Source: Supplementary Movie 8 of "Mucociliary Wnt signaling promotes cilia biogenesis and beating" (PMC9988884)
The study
The authors use Xenopus tropicalis (frog) embryos, whose skin carries multiciliated cells with beating motile cilia, to ask whether Wnt signalling components have a role in motile cilia. Anaesthetised embryos laid on agarose can glide by ciliary beating, so gliding is used as a read-out of ciliary function.

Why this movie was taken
It is one of a set of tracking movies comparing control, ccny/l1 and lrp6 morpholino embryos with DMSO or okadaic acid (OA), a phosphatase inhibitor used here against protein phosphatase 1. This one shows embryos injected with morpholinos against ccny and ccnyl1 (Cyclin Y and its homologue) and treated with OA (label: ccny/l1 Mo +OA); methods give 10 nM from stage 26 to 32. Ten whole embryos are seen in a single greyscale field, without fluorescence. Coloured dots and lines are manual tracks of one point per embryo; colours only tell tracks apart, and some are reused. One image per second, 20 images; printed clock 00:00 to 00:19. No scale bar.

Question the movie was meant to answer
Do ccny/l1 morphant embryos treated with OA move over the gel, how far, and how much does this differ between embryos?

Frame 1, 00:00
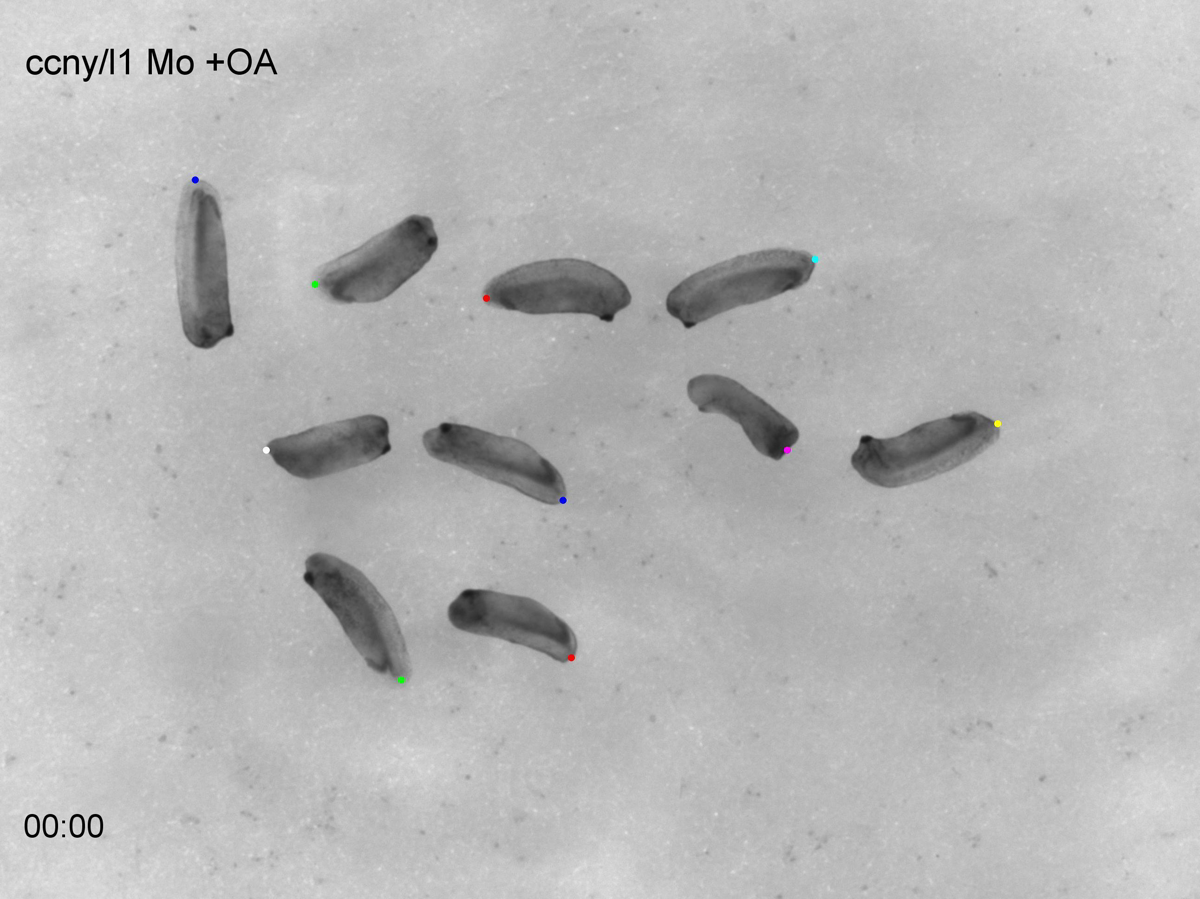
These are ten tailbud-stage frog embryos lying on agarose, most on their flanks. In most, the dark cement gland, a mucus-secreting organ under the head, marks the anterior end, and the paler fin tissue marks the tail, where most tracking points sit. Yolk and pigment darken the trunk. Scattered through the epidermis, too small to resolve here, are multiciliated cells, each carrying many motile cilia. In normal embryos dynein motors bend these cilia in coordinated strokes that drive fluid tailward, so an anaesthetised embryo, with its muscles silenced, glides head first.

Cyclin Y and its homologue activate CDK14/16-type kinases that phosphorylate the Wnt co-receptor LRP6; these embryos received morpholinos to deplete both cyclins. OA tests whether excess phosphatase activity, presumably PP1, underlies any ciliary defect. If so, inhibition should restore gliding, although OA also blocks PP2A, often more potently.

The embryos have formed recognisable head-to-tail axes, so axis formation has not broadly failed. One is shorter and kinked, which might alter its contact with the gel or reflect a sicker embryo. The animals are well separated, with heads pointing in various directions, so a shared drift should be distinguishable from head-led gliding. No tracks have formed yet, so this frame cannot show whether cilia are beating.

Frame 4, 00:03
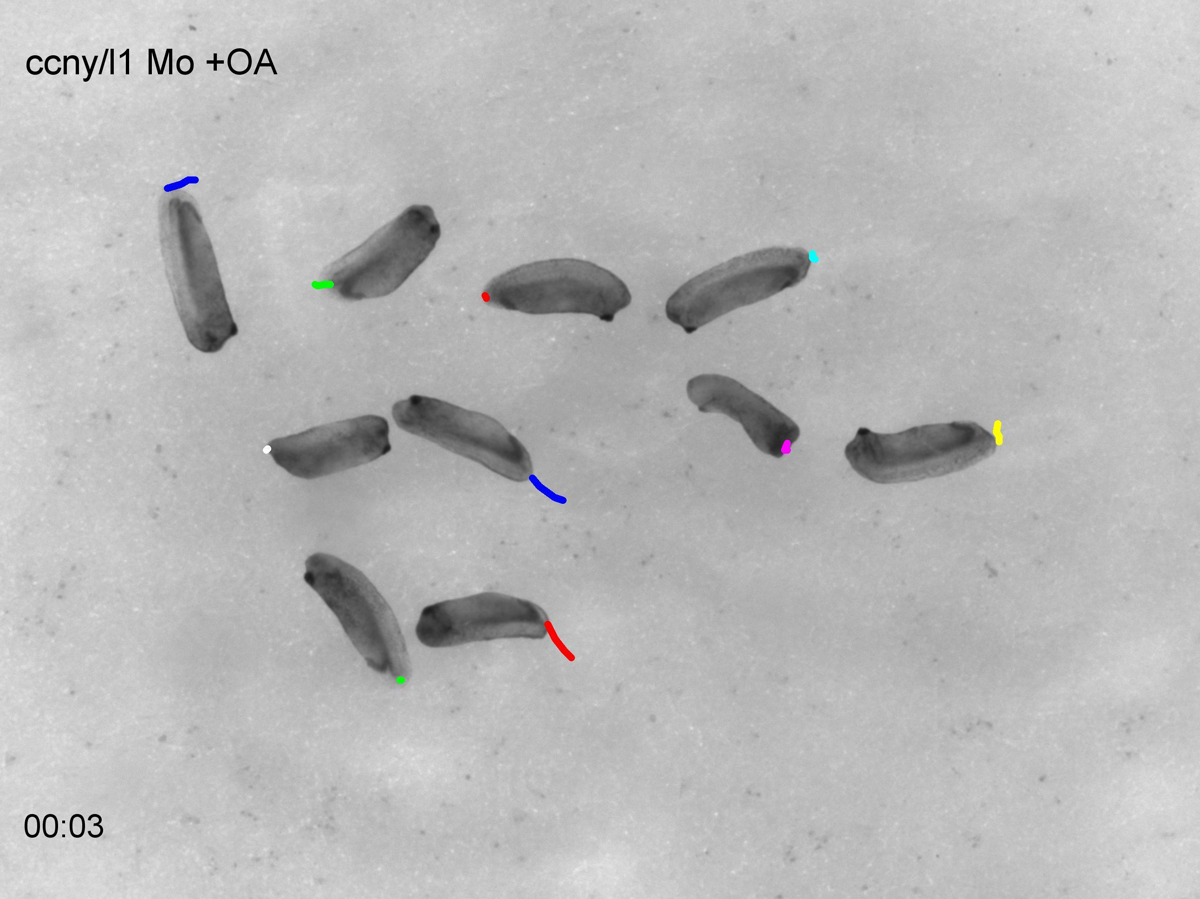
Motile cilia are probably driving some of these embryos already, though very unevenly. Two embryos, one in the centre and one at the lower edge of the group, each glide head first by about a quarter of a body length in three seconds, the lower one turning by about 20° as it goes. A third creeps head first by about 6% of its length. Their bodies do not flex back and forth, and they travel roughly along their own axes while neighbours stay put, which argues against swimming or a shared current.

Two others mostly turn, each by 10–12° toward its belly side, but in different ways. One swings its tail around a point near its head, as if the head were held to the gel. The other turns about its middle, head and tail sweeping equally, while it edges forward, so its thrust is probably unequal along the body. Because the tail is tracked, their marks partly record rotation and overstate forward travel.

Of the remaining five, one inches forward and turns slightly, and four, including the kinked embryo, barely move. Weak or poorly coordinated beating, adhesion, or variable morpholino or OA effect could explain this. Without the comparison groups, these movers do not yet demonstrate OA rescue.

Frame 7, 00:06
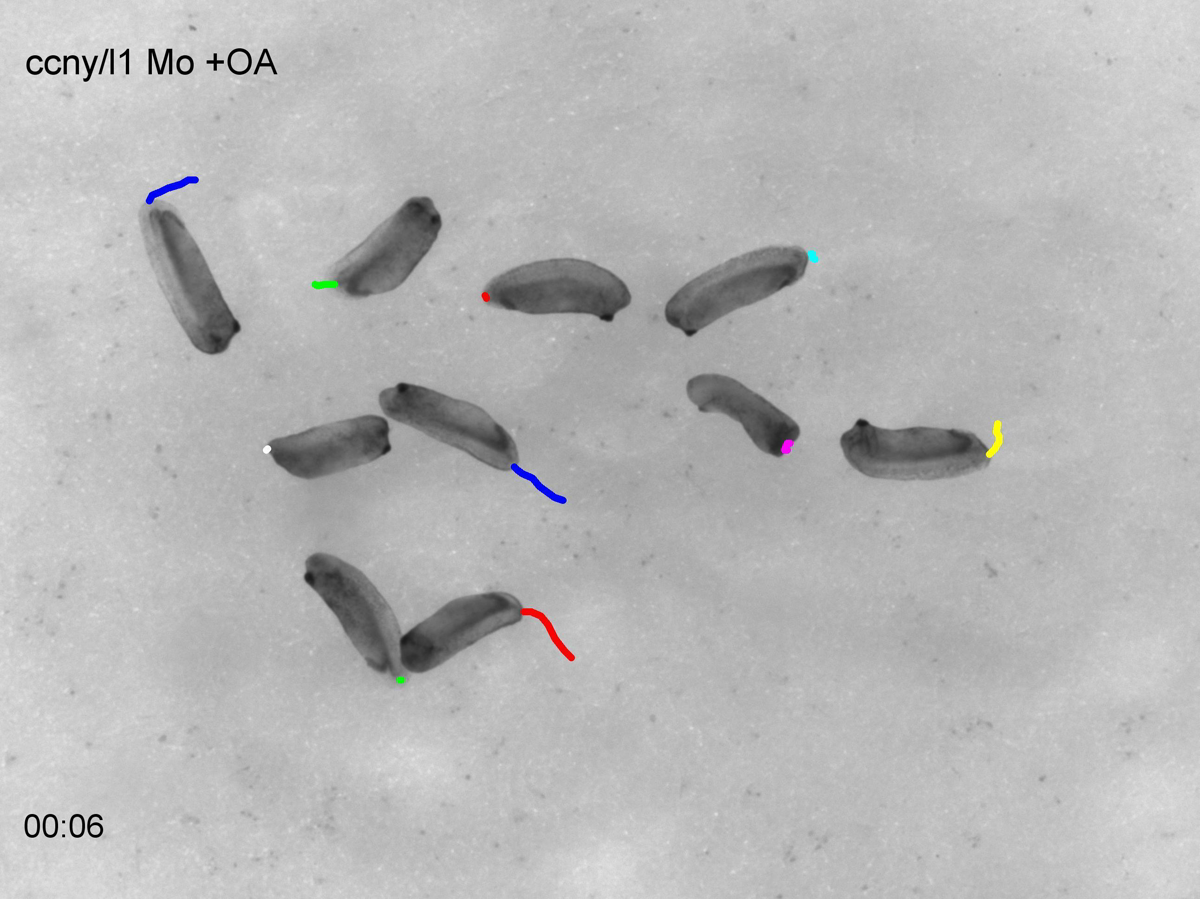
Ciliary thrust probably still moves the same embryos, but the central one stalls abruptly. Between 00:04 and 00:05 its speed falls from about 6% to 2% of a body length per second, just as its head comes within a few percent of a body length of a neighbour's head. It then creeps on, so the interval's advance is less than half the previous one. A push left over from handling is an unlikely driver, since viscous drag should stop so small a body almost at once. Drag or disturbed flow beside the neighbour could slow it, or beating may falter; cilia are too small to see here. The creeping embryo slows too, by about a quarter.

The lower embryo swings its axis by another 23° or so while advancing, until its head reaches its neighbour's tail. A nearly rigid body turning this way suggests unequal propulsion or friction between its two ends. The neighbour is not visibly displaced, and contact may now restrict the glider, making later travel a poorer measure of ciliary output.

The two turning embryos continue at unchanged rates. One keeps pivoting near its head, consistent with a hold there, perhaps by cement-gland mucus; the other still turns about its middle, so its head is not anchored. Four embryos remain almost still, so the difference between embryos persists.

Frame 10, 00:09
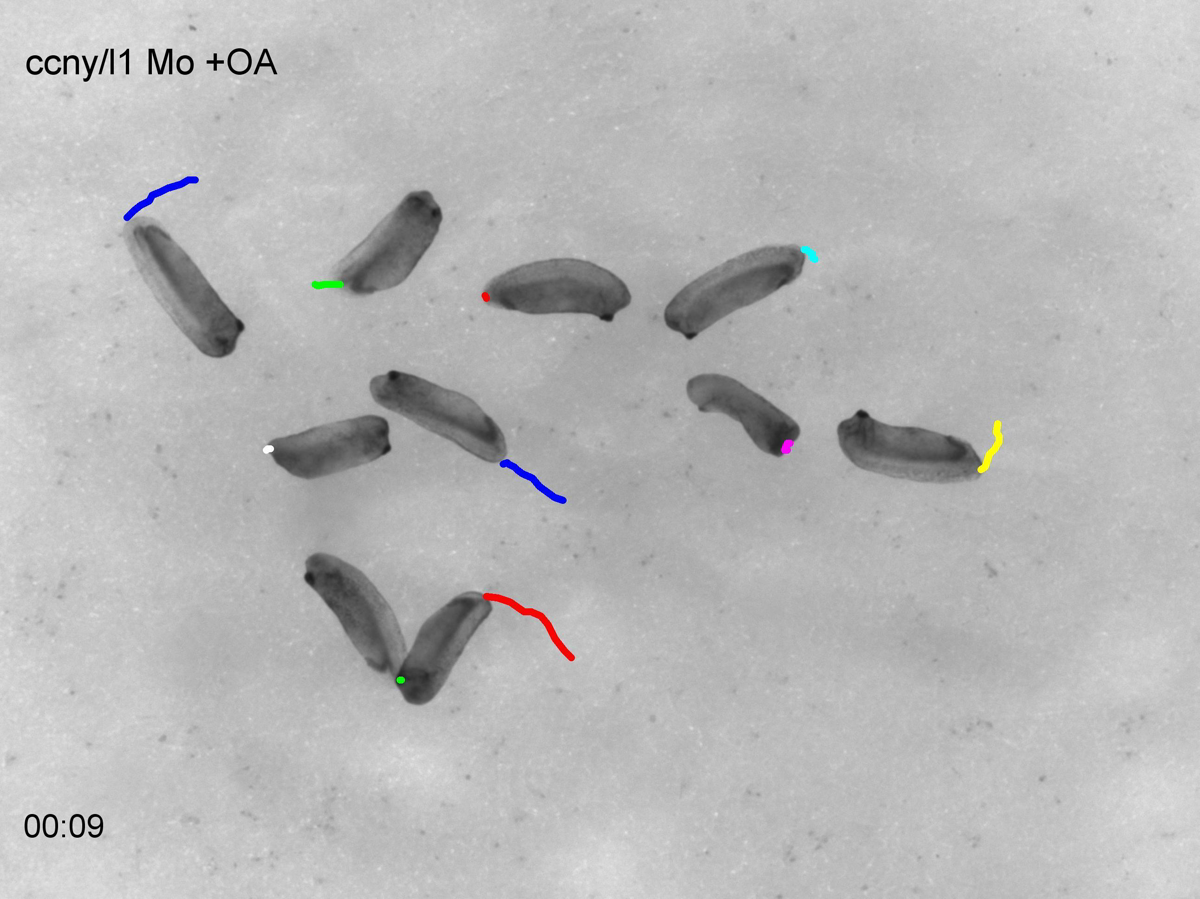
Forward gliding fades further while turning persists, so ciliary thrust in these embryos probably still works but is weakly converted into travel. The central embryo advances head first by only about a tenth of a body length, less than in either earlier interval, as its head edges past its neighbour's head. Declining beat, growing gel friction or drag in the narrow gap beside the neighbour could each explain this.

The lower embryo is deflected rather than stopped: its head slides past its neighbour's tail while its own tail sweeps inward, rotating the body by another 25–30°. Contact probably guides this turn, but the turn began before they touched, so uneven thrust or friction likely contributes. The neighbour stays put, suggesting firm adhesion and little ciliary drive of its own.

The two turning embryos keep their rates and opposite senses, which further argues against a common current. One still pivots close to its head; the other swings head and tail by equal amounts about its middle and edges forward, as expected of unbalanced thrust rather than an anchored head. The creeping embryo gains only slightly, and the others remain almost still.

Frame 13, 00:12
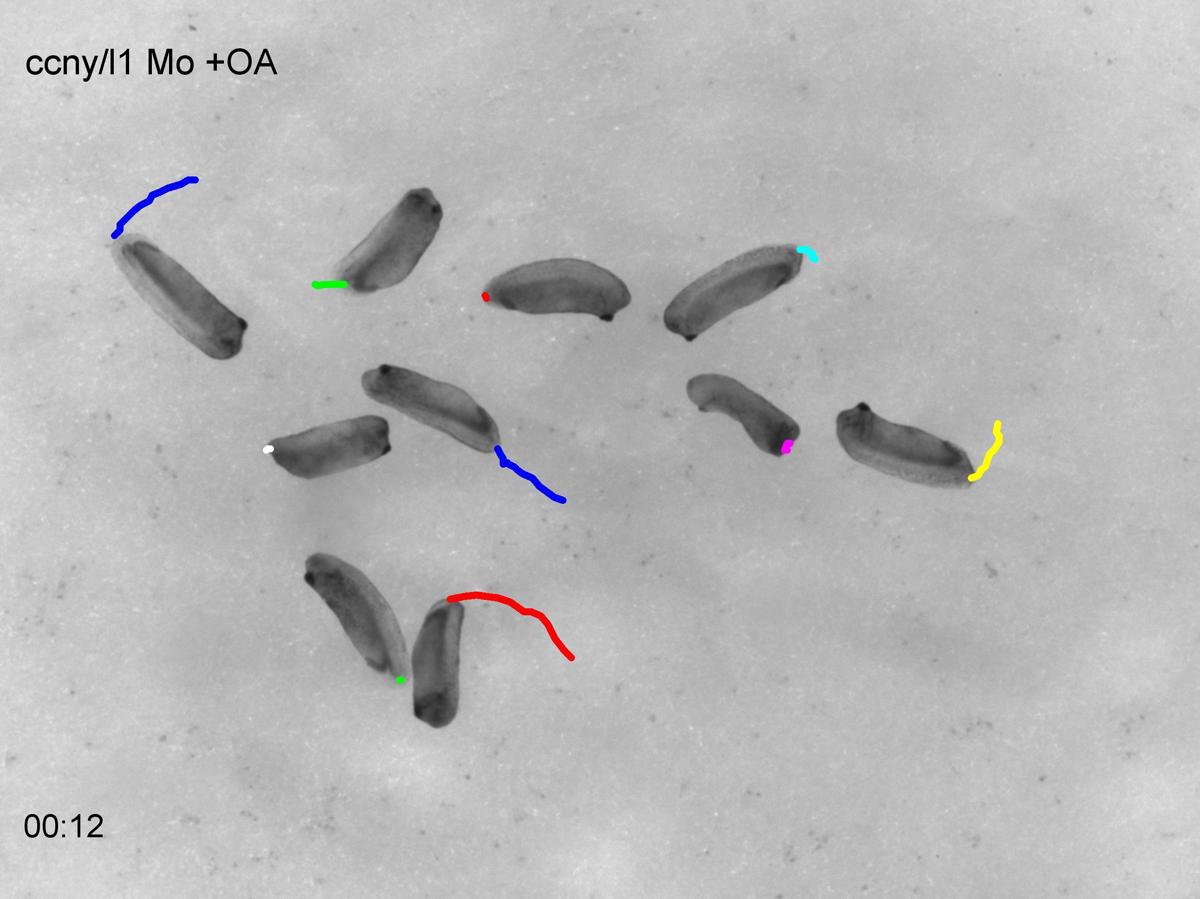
Ciliary propulsion probably persists in the lower embryo, which keeps turning after it loses contact with its neighbour. Its head slides clear within about two seconds, yet its axis rotates by nearly 30° over the interval while its centre advances by roughly a tenth of a body length. The turn outlasts the collision, so contact was not needed to sustain it. Uneven thrust along the skin, or drag concentrated at one end, fits better. The neighbour's unchanged position shows that it was not merely pinned by the collision; it may be adherent, weakly ciliated or beating poorly.

The central embryo covers only about 7% of its length, but its slowest moment comes just after 00:09 and it is speeding up again by 00:12, as its head draws clear of its neighbour's head. Renewed acceleration needs a continuing source of force, which favours ciliary drive.

One turning embryo keeps its rate and still pivots near its head. The other, turning in the opposite sense about its middle, slows modestly. The creeper advances by only about 2% of its length, and the others barely move.

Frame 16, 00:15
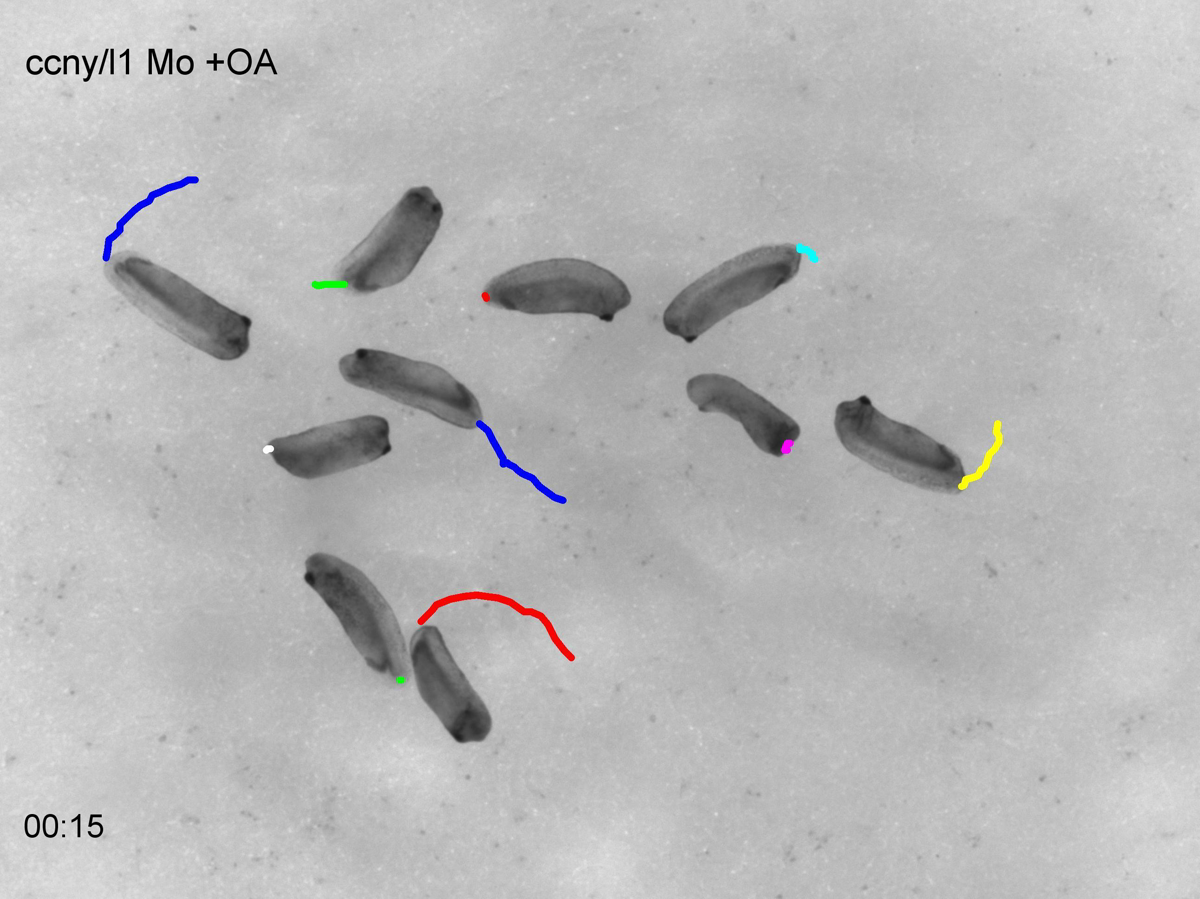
Ciliary thrust is probably still being generated, because the central embryo speeds up again. It advances by nearly a fifth of a body length, almost three times its previous step, at a fairly even pace and without visible body flexing. Renewed travel needs a continuing source of force, so the earlier slowing looks more like variable drag or fluctuating beating. As in every earlier interval, its path runs 15–20° oblique to its axis, toward the belly side, as would happen if thrust or friction differed steadily between its dorsal and ventral sides.

The lower embryo rotates about another 35° in the same sense, its fastest turning yet, while moving head first away from its neighbour. Its tail swings in beside the neighbour's tail, which still does not move. This sustained, one-directional turning fits a persistent imbalance in propulsion or drag, with enough force to keep the body moving.

The two turning embryos continue, still in opposite senses, by about 10° and 8°. The creeping embryo has almost stopped, and the others hardly move, so movement remains confined to a few animals.

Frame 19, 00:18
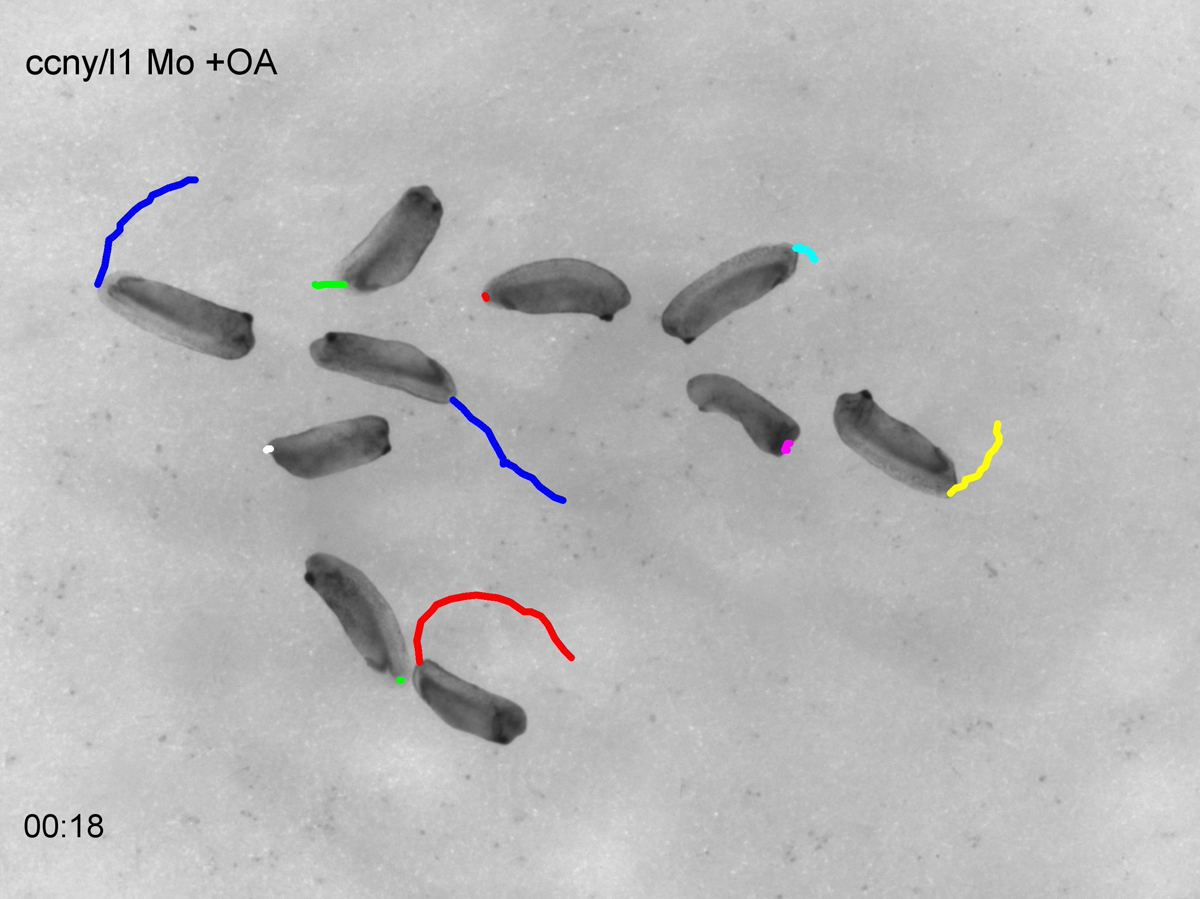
Ciliary thrust probably still drives the central embryo, which sustains its recovery by advancing another fifth of a body length at an even pace, still slightly oblique to its axis. Regained speed held over about six seconds, in a body that does not flex, fits ongoing ciliary drive.

The lower embryo moves head first by a similar amount while turning another 30° or so in the same sense. Its tail slides past the neighbour's motionless tail. It has now nearly reversed its heading, so its net displacement understates the work its cilia have probably done.

Both turning embryos keep going in opposite senses, one by about 11°, the other by about 7°. The first creeper is almost at rest, while the slower one, so far advanced by less than a tenth of a body length, picks up a little. Four embryos remain essentially still. Some morphants under OA therefore retain propulsion, but rescue still needs the DMSO comparison.

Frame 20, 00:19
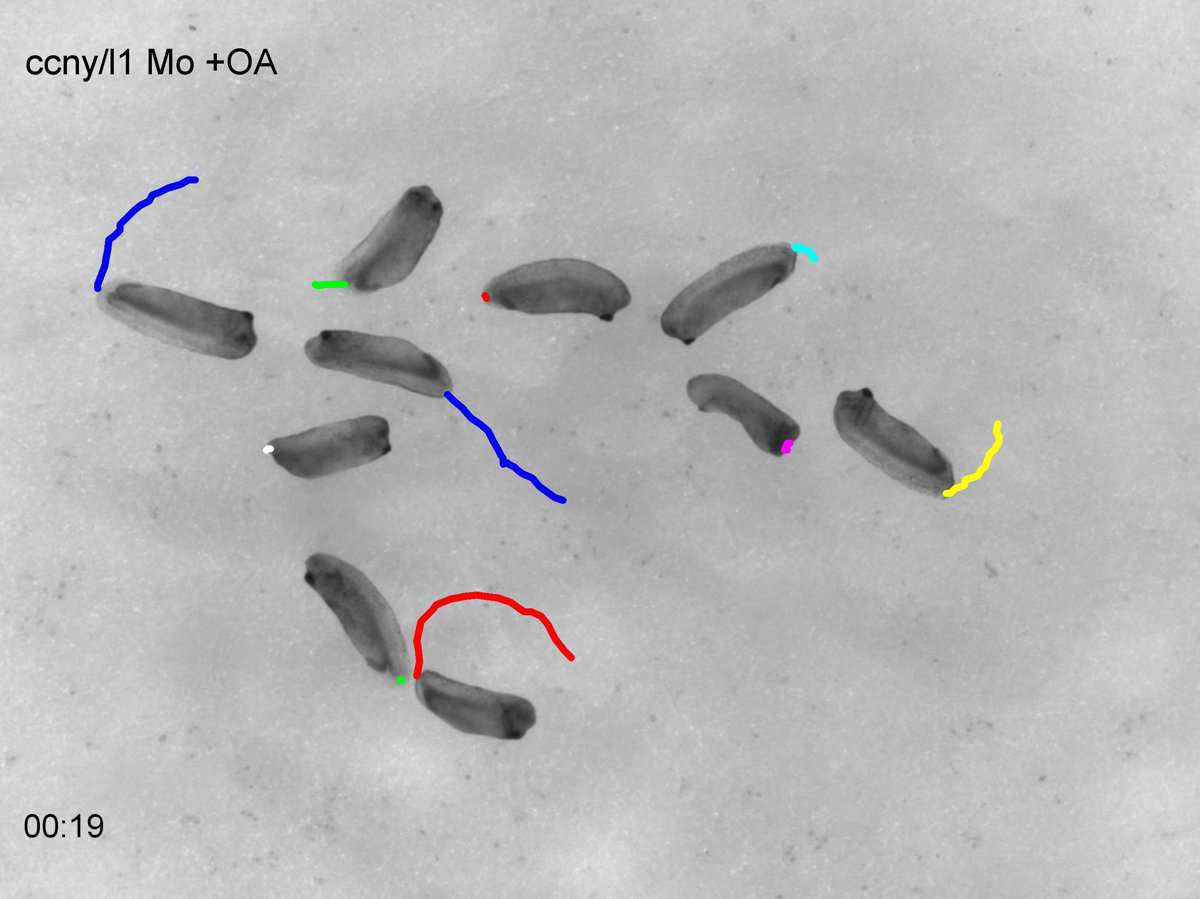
Cilia probably keep driving the same few embryos to the end. In this last second the central embryo advances head first by about 4% of its length, roughly half its recent pace though no neighbour is close, so its speed can change without contact. The lower one turns another 11° in the same sense and completes a half turn. The two turning embryos keep their slow, steady rates of about 4° and 2° per second, and the four still ones stay put.

Over 19 seconds, the central embryo's tail travels about one body length. The lower embryo's tail traces nearly two, inflated by rotation. The two turners draw long tail arcs while their centres shift a fifth to a quarter of a body length, two embryos creep by less than a fifth, and four remain essentially still. Depletion of the cyclins with OA therefore leaves movement possible but very uneven, perhaps reflecting variable knockdown, OA response or adhesion.

Whether OA restored movement requires the untreated morphants. Even then, OA's action on PP2A and the unseen cilia would leave PP1 and ciliary beating as inferences.

